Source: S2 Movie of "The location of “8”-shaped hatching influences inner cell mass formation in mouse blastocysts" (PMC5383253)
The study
The authors make mouse embryos by IVF (B6D2F1 eggs, ICR sperm), culture them one by one, and film them continuously to sort blastocysts by how they hatch from the zona pellucida, the shell around the embryo. They then ask how hatching behaviour relates to the form of the inner cell mass, examined separately by immunostaining at 120 h after insemination.

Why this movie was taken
It is an example from the time-lapse monitoring used to sort embryos by hatching mode, judged from the size of the opening in the zona and the shape of the blastocyst. One untreated embryo is shown in a single greyscale transmitted-light panel, without fluorescent markers. Embryos were kept in KSOM medium at 37 °C in 5% O2 and 5% CO2, in a Primo Vision culture dish, and imaged every 5 min until 120 h after insemination. The first and last frames show no clock or scale bar; the period covered by this movie is not stated. Many frames in the file are repeats.

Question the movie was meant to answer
How do the shape of the embryo and its relation to the zona pellucida change over time?

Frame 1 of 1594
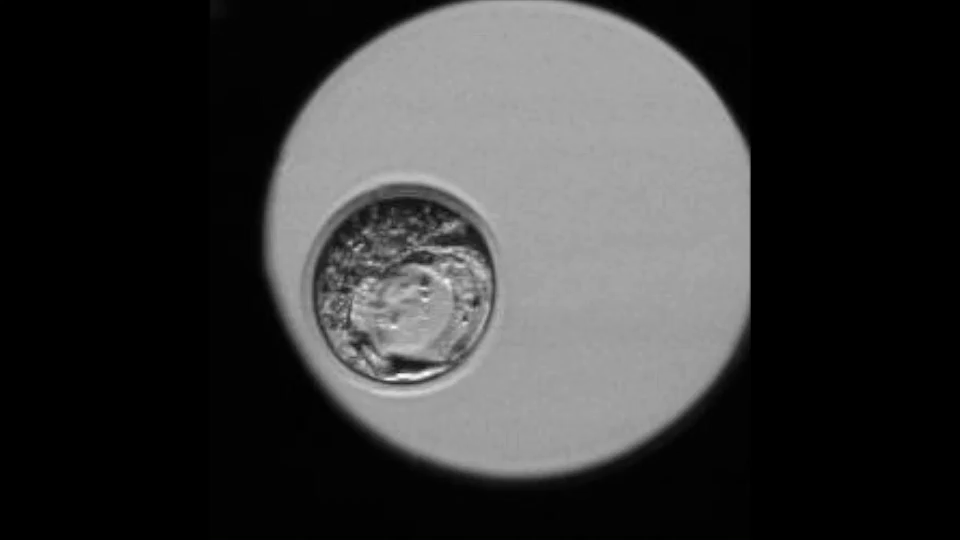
The embryo is a mouse blastocyst still enclosed in its zona pellucida, the glycoprotein shell laid down around the egg. In blastocysts generally, an outer epithelium, the trophectoderm, is sealed by tight junctions and pumps sodium inward through Na⁺/K⁺-ATPase; water follows, partly through aquaporins, and fills the blastocoel. The inner cell mass, which will supply the epiblast and primitive endoderm, sits against one side of that cavity. Fluid pressure stretches the trophectoderm against the zona, often interrupted by brief collapses, and together with trophectoderm-derived proteases this is thought to thin and breach the shell. In culture, with no uterine proteases to help, the embryo must make its own exit, and the movie follows where and how widely the zona opens and how the embryo deforms through it.

Here the embryo has already cavitated: a smooth, clear region, probably the blastocoel, lies off centre, with dense granular cells heaped on one side and a thinner cellular border elsewhere. The heap may include the inner cell mass, but without lineage markers I cannot separate it from overlying trophectoderm. The zona remains a continuous, round ring with no visible opening or protruding cells. Narrow clefts beside the cells suggest that the embryo is incompletely expanded or partly collapsed, so hatching has not visibly begun.

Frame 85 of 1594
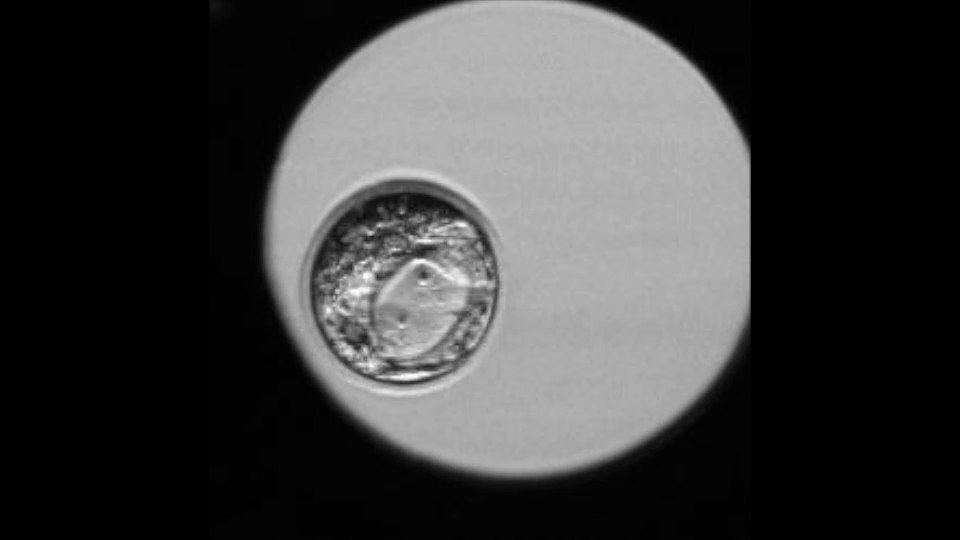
The blastocyst re-expands inside its shell, then begins to give a little back. The cleft between the granular heap and the neighbouring border cells closes early, the space at the opposite side narrows, and the embryo widens smoothly by 2–3% over about the first two thirds of the interval. This fits fluid pumping pressing the trophectoderm outward and supports the earlier reading of incomplete expansion. Its diameter then slips back by nearly 2%, so it ends only about as wide as it began: probably a slow fluid loss or a local contraction.

The cavity follows a similar course. It first broadens into an angular space, its corners perhaps marking where flattened trophectoderm cells meet. Then, as the embryo narrows, the granular cells beside the heap bulge inward, leaving a smaller, sharply bounded clear area. Falling pressure would allow that bulge, but cells rounding to divide or the embryo turning within the zona remain possible; one optical plane cannot separate these or measure cavity volume. This is not a collapse, because no wide gap reopens beneath the zona. The shell remains unbroken, with no cells protruding, so hatching has still not visibly begun.

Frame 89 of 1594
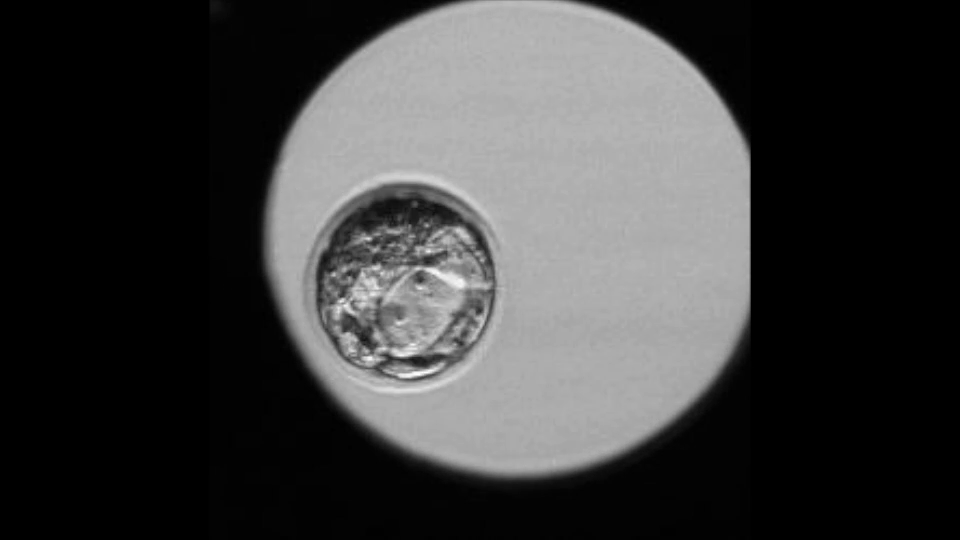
The blastocyst has just made a small, quick contraction, undoing all of its recent expansion. Its outline draws in by about 5% in diameter, below its starting size, while the zona keeps nearly its former size, so a narrow space reopens between shell and cells, clearest beside the lower granular cells. The outer cells lose their smooth, stretched contour and bulge separately, with shallow notches between them, as expected when trophectoderm tension from inside pressure falls. The cavity also looks a little smaller.

The likely cause is a brief loss of blastocoel fluid through a leak between trophectoderm cells, perhaps with actomyosin contraction pulling the epithelium inward. In other mouse blastocysts, such weak contractions are common and are reversed as ion pumping refills the cavity. Neither leakage nor contractility is visible directly here. The cavity persists, so this is a partial deflation rather than a full collapse. The zona still shows no opening.

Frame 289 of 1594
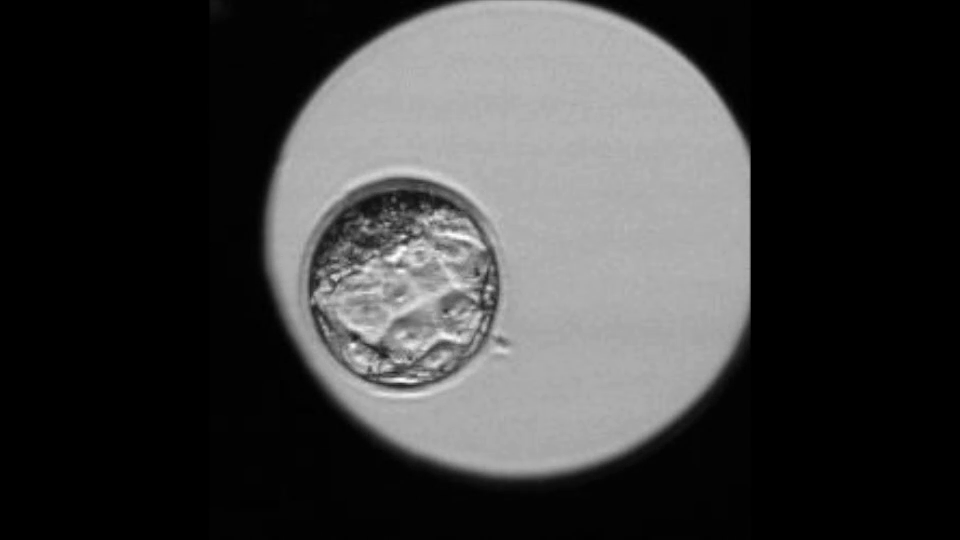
The blastocyst went through a full cycle of collapse and refilling, and now presses harder on its shell than before. The contraction I called partial was the start of a deeper collapse: the embryo soon shrank away from the zona, its surface became scalloped as individual trophectoderm cells bulged, and the clear cavity was largely lost from view.

Recovery was slower and steadier. The outline smoothed and the gap closed, as expected if the epithelium resealed and ion pumping drew water back in. The trophectoderm is now stretched into broad, flat cells, whose polygonal borders and probable nuclei show across the cavity, while the dense granular cells form a cap on one side. The zona is slightly wider and looks thinner, consistent with stretching, though proteolysis may contribute.

A tiny body has appeared just outside the zona, away from the cap. It could be a first trophectoderm projection through a small breach or merely adhering debris; no opening is resolved, so hatching is not yet established.

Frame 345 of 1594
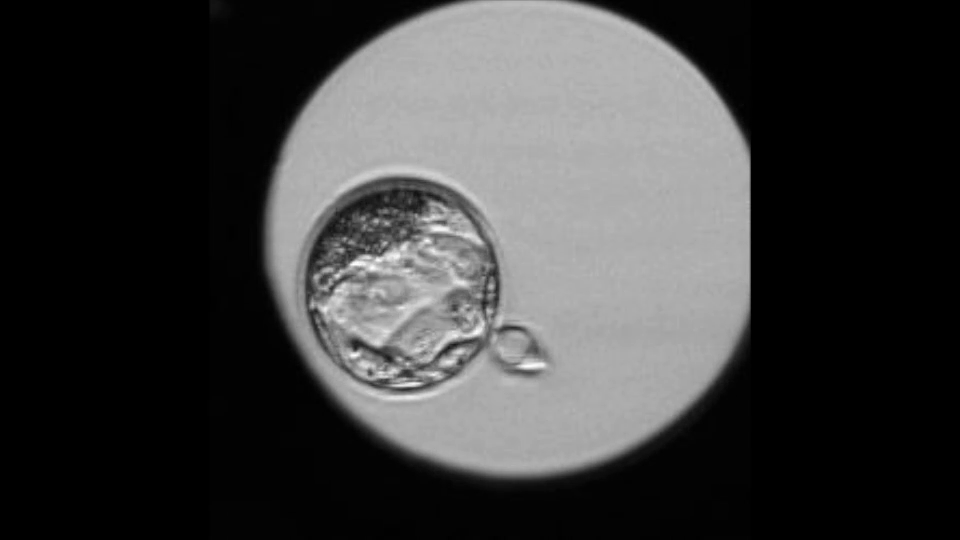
The blastocyst has probably begun to push trophectoderm through a very small breach in its zona, and loses some fluid as it does so. The tiny body outside the shell stays anchored at one point, lengthens into a tapered projection, then gains a clear, rounded vesicle at its base while the older refractile material remains at the tip. Growth from a fixed base makes the earlier debris explanation unlikely.

The embryo first widens by about 3–4%. Then, just as the vesicle fills, its diameter drops abruptly by about 3%, or roughly a tenth of its volume if it stays spherical, and begins to climb again. The vesicle could hold only about a hundredth of that volume, so most of the lost fluid probably escaped through a leak between cells, perhaps at the strained breach. The zona recoils with the embryo and no gap opens, so this is much smaller than the earlier collapse, and the refilling suggests a quickly resealed epithelium.

The vesicle is probably a bleb or small herniation of a mural trophectoderm cell, inflated by cytoplasm or fluid forced out under pressure. It shows no clear nucleus, so a whole cell may not have escaped. Its narrow attachment implies a small opening, though the hole itself is not resolved. The granular cap holds its position on the far side.

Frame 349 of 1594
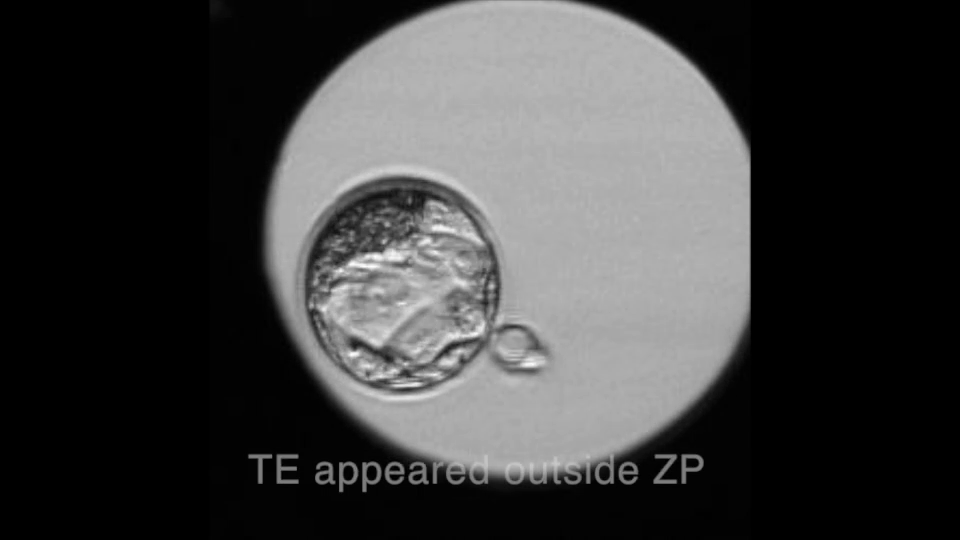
The blastocyst is holding steady at the start of hatching, with a small part of its trophectoderm outside the shell. The authors' caption now names this material as trophectoderm (TE) outside the zona pellucida (ZP), which supports the earlier reading of a projection over debris. It is their judgement from shape, though, since no lineage marker is present, and whether a whole cell or only a bleb has escaped remains open.

The vesicle keeps about the same size and narrow attachment, and the refractile material at its tip changes shape only slightly. The embryo still fills the stretched zona, with no gap reopening beneath it, so the blastocoel has not visibly lost pressure. The breach probably remains too tight for rapid outflow of cells. It lies well away from the granular cap, so if that cap contains the inner cell mass, mural trophectoderm is leading the way out.

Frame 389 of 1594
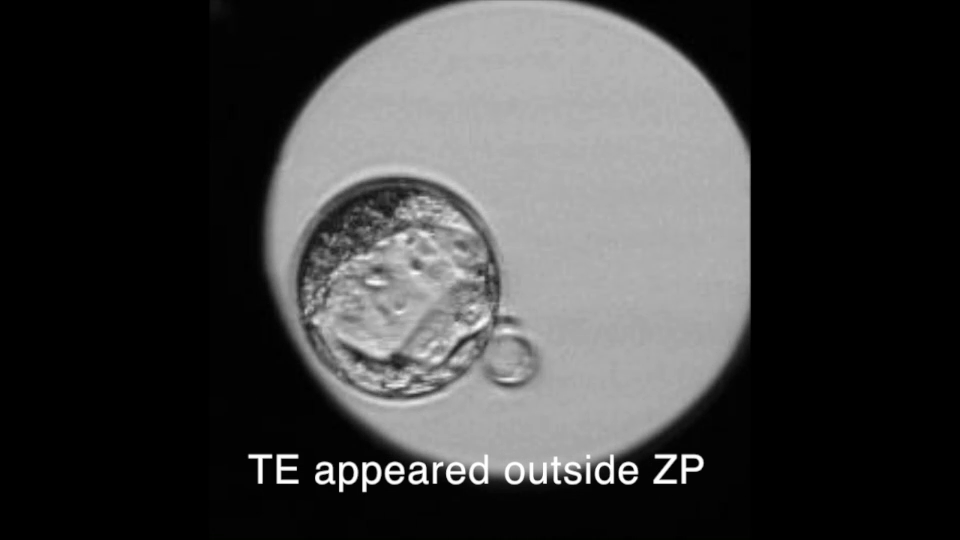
The blastocyst keeps expanding while its escaped trophectoderm swells and rounds up, so pressure is still building despite the breach. The embryo and its tightly fitting zona widen by a few percent. The cavity's clear area extends toward the granular cap, and more probable nuclei or cell details show across the stretched wall. Part of that change is fairly abrupt and could reflect a focus shift or embryo rotation rather than cell movement.

Outside, the vesicle enlarges slightly and becomes nearly spherical as the refractile tip shrinks into its edge. Tip and vesicle may therefore belong to one membrane-bound protrusion, although the tip could have turned out of view. The vesicle also settles closer against the zona, as a flexible neck would allow.

Late in the interval, a small second bulge emerges beside its base. More trophectoderm is probably being squeezed through the same narrow breach, but a neighbouring hole is possible. No wide opening is visible.

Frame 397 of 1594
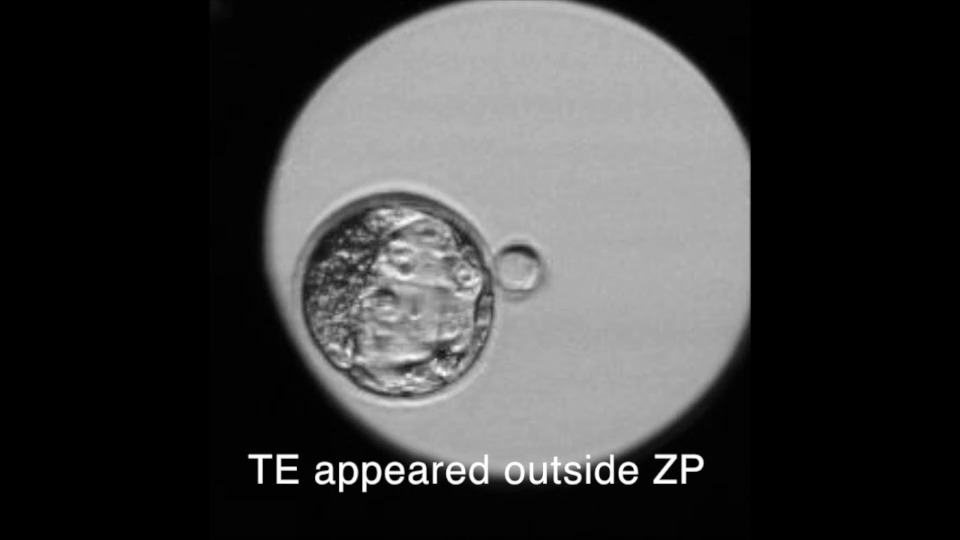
The blastocyst is contracting modestly and turning, so the build-up of pressure has paused. Its diameter falls by about 7% and the stretched zona recoils with it, looking thicker on the side above the granular cap, where a narrow gap may also be opening. The likely cause is a loss of blastocoel fluid or trophectoderm contraction. The cavity persists and the wall shows little scalloping, so this is much weaker than the earlier collapse.

Shrinkage begins first. Then the cap and the escaped vesicle swing the same way by roughly 45°, keeping their positions relative to each other. The whole embryo and shell have therefore probably rolled together in the well, and the changed pattern of cells inside need not mean migration. The shared movement also suggests that the vesicle remains tethered at the breach.

The vesicle stays round and full despite the contraction, so fluid probably does not flow back freely through its neck. The small second bulge draws out into a thin stalk and is then lost from view as the embryo shrinks. It may have been a small herniation pulled back as pressure fell, or simply the neck seen at another angle.

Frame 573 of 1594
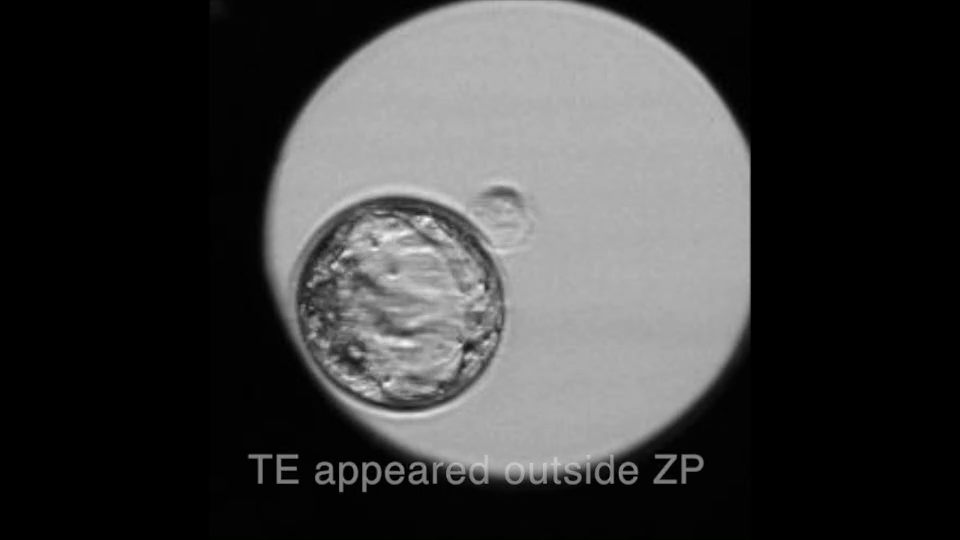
The blastocyst regains the volume lost in the last contraction, but in a sawtooth rather than smoothly, and hatching stalls at the narrow breach. Its diameter recovers by roughly 7% overall. It first climbs steadily, then drops abruptly by about 3–4% twice, refilling slowly each time. Slow filling and sudden loss fit ion pumping interrupted by brief leaks between trophectoderm cells, though contraction of the wall could contribute. Both drops begin at almost the same diameter, which is also where the previous contraction started, so the stretched wall and shell may have a limit; that is a guess.

Midway, a small second bulge swells at the vesicle's base and pushes the vesicle outward. It vanishes at the first drop, leaving only a pointed link to the zona. Trophectoderm was therefore probably herniating and was drawn back as pressure fell. The old vesicle keeps its size through that drop, supporting a tight neck, then enlarges later, partly perhaps through defocus.

As the cavity broadens, the granular cap thins to a crescent, probably flattened by pressure. Later it looks diffuse, more likely because the embryo tilts than because cells disperse: the vesicle shifts further around and loses focus at the same time. Late on, a wall cell opposite the cap bulges inward and is then lost from view; rounding for division is one possibility, tilt another. Further escape probably needs the zona to weaken or tear.

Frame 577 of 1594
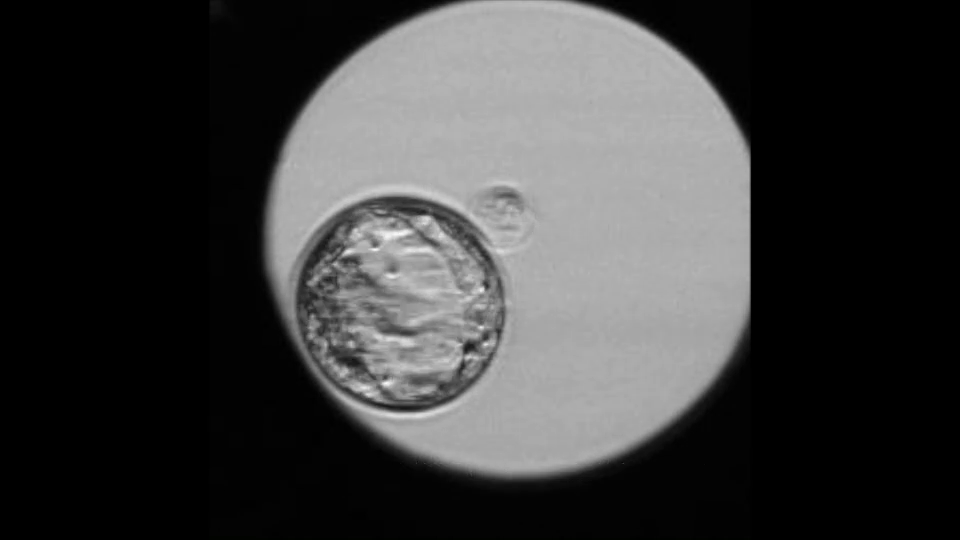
The blastocyst is holding its pressure, and hatching remains stalled at the narrow breach. Its diameter is unchanged, the trophectoderm stays flush against the stretched zona, and no further trophectoderm has come out. Pumping into the blastocoel is therefore probably balanced by leakage and by the resistance of the shell, with the epithelium still sealed.

Only fine detail differs. Among the granular cells, a dark patch around a small bright spot loses its distinct form, while the outlines of the flattened wall cells and a small round body seen across the cavity stay in place. Organelles or cells shifting slightly could do this, as could a small tilt or focus change; nothing here shows a division or the cap reorganising.

The escaped vesicle keeps its size and position beside the zona. Its upper part now looks more granular and less uniformly dark, which hints at cytoplasm inside rather than fluid alone, but a nucleus is still not resolved.

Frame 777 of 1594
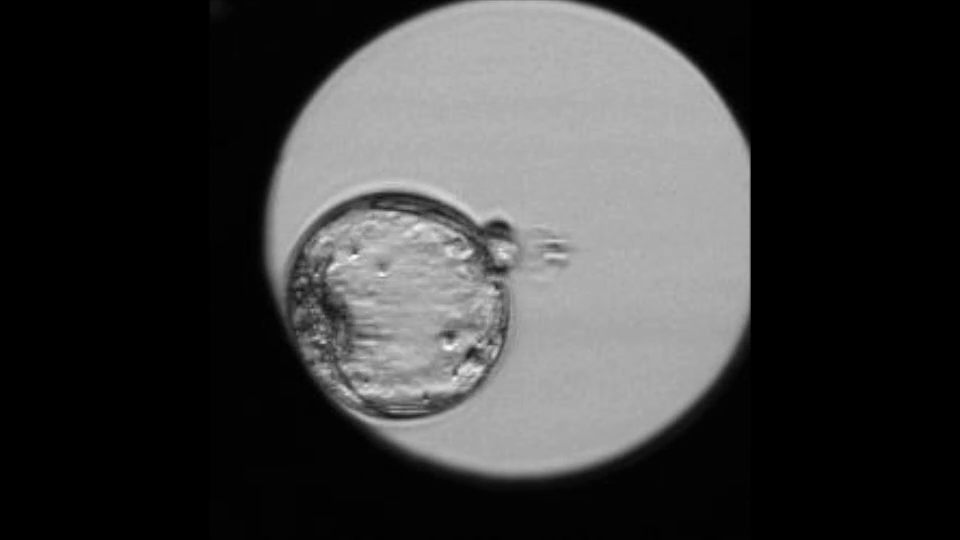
Hatching has resumed: the blastocyst is squeezing a second, broader bulge of trophectoderm through the zona, ending the stall. The embryo first widens by several percent. Then a small bright knob appears at the shell surface, between embryo and old vesicle, and enlarges while its base broadens. Rising blastocoel pressure on a locally weakened zona would explain this order, and the breach is probably widening, though its edges are not sharply resolved.

The bulge then shows that it shares the embryo's pressure. After the embryo has widened by about 10%, the bulge balloons into a clear sphere; within a few frames it shrinks sharply as the embryo narrows by about 5%, and both refill. Two smaller dips follow, and the embryo ends about 7% wider than at the start. Brief leaks across the trophectoderm, resealed and followed by pumping, fit this pattern, though wall contraction may help.

The old vesicle is carried outward and swings around the new bulge, while a small body on the cavity wall barely moves, so rotation of the whole embryo cannot explain most of this. The vesicle probably remains tethered to the advancing bulge, but its link is unclear and it fades, through defocus or perhaps degeneration. The granular cap sharpens into a crescent roughly opposite the exit, perhaps through slight tilt, again suggesting that mural trophectoderm leads.

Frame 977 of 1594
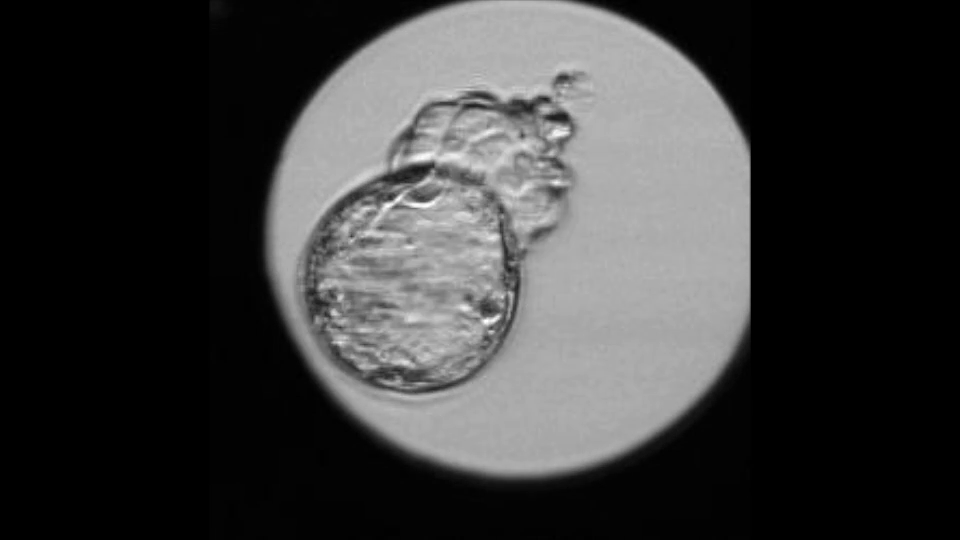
The blastocyst's hatching has shifted from a tight herniation to large-scale escape: a broad, multicellular lobe now lies outside the zona. For most of the interval the embryo cycles between slow filling and quick loss. Early on it narrows abruptly by about 5% while the inflated exit bulge shrinks with it, then it refills past its former size, with smaller losses, as the bulge becomes lobed and then tapered. Bulge and blastocoel therefore probably share one pressure.

Near the end, at its widest yet, the embryo empties part of itself outward. The enclosed part loses about 9% of its diameter over a few frames, roughly a quarter of its volume, just as the lobe spreads beside it; the lobe then keeps growing while the inside stays narrow. The weakened zona probably tore or opened wider and let built-up pressure drive fluid and cells out. The opening's edges are not resolved, and overlap hides its true size.

The lobe is probably mostly trophectoderm, with several cell outlines and a scalloped surface, so its wall is less tense than the epithelium inside. Rounded remnants at its far end are probably the first vesicle and bulge, carried ahead. A large cavity persists, and oblique folds converging near the exit may be wall drawn toward it. The enclosed part has also shifted away from the well wall, with perhaps a slight turn. The granular cap had already become diffuse, so I cannot tell where the inner cell mass lies.

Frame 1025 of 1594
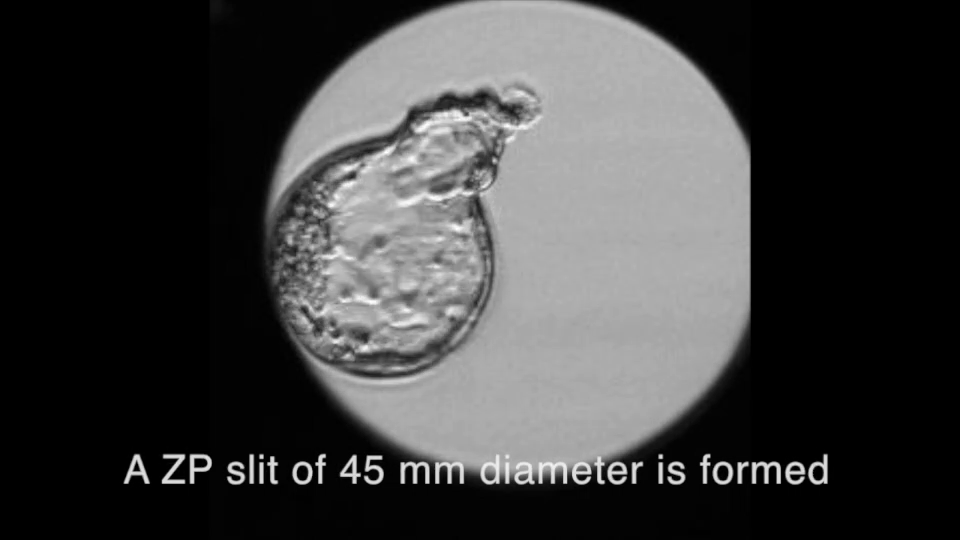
The blastocyst is now hatching through a wide slit, but its escaped trophectoderm has shrunk back rather than advancing steadily. The outside lobe first shows polygonal cell outlines, then abruptly shortens and becomes pleated, while the enclosed part narrows only slightly. Some fluid loss or actomyosin contraction could slacken the lobe this way, though tilt may exaggerate it.

A second abrupt change is probably the embryo rolling within the well, which brings the exit into profile. The zona's edge ends at a notch beside the neck, and the clear space appears to continue toward the lobe, as if one blastocoel spans the opening. The caption gives the slit as 45 mm, surely meant as 45 µm, consistent with the multicellular escape. The old vesicle probably remains attached at the lobe's tip.

The granular cap returns to view well away from the exit, so its earlier diffuseness was probably due to orientation. If it holds the inner cell mass, mural trophectoderm is still leading.

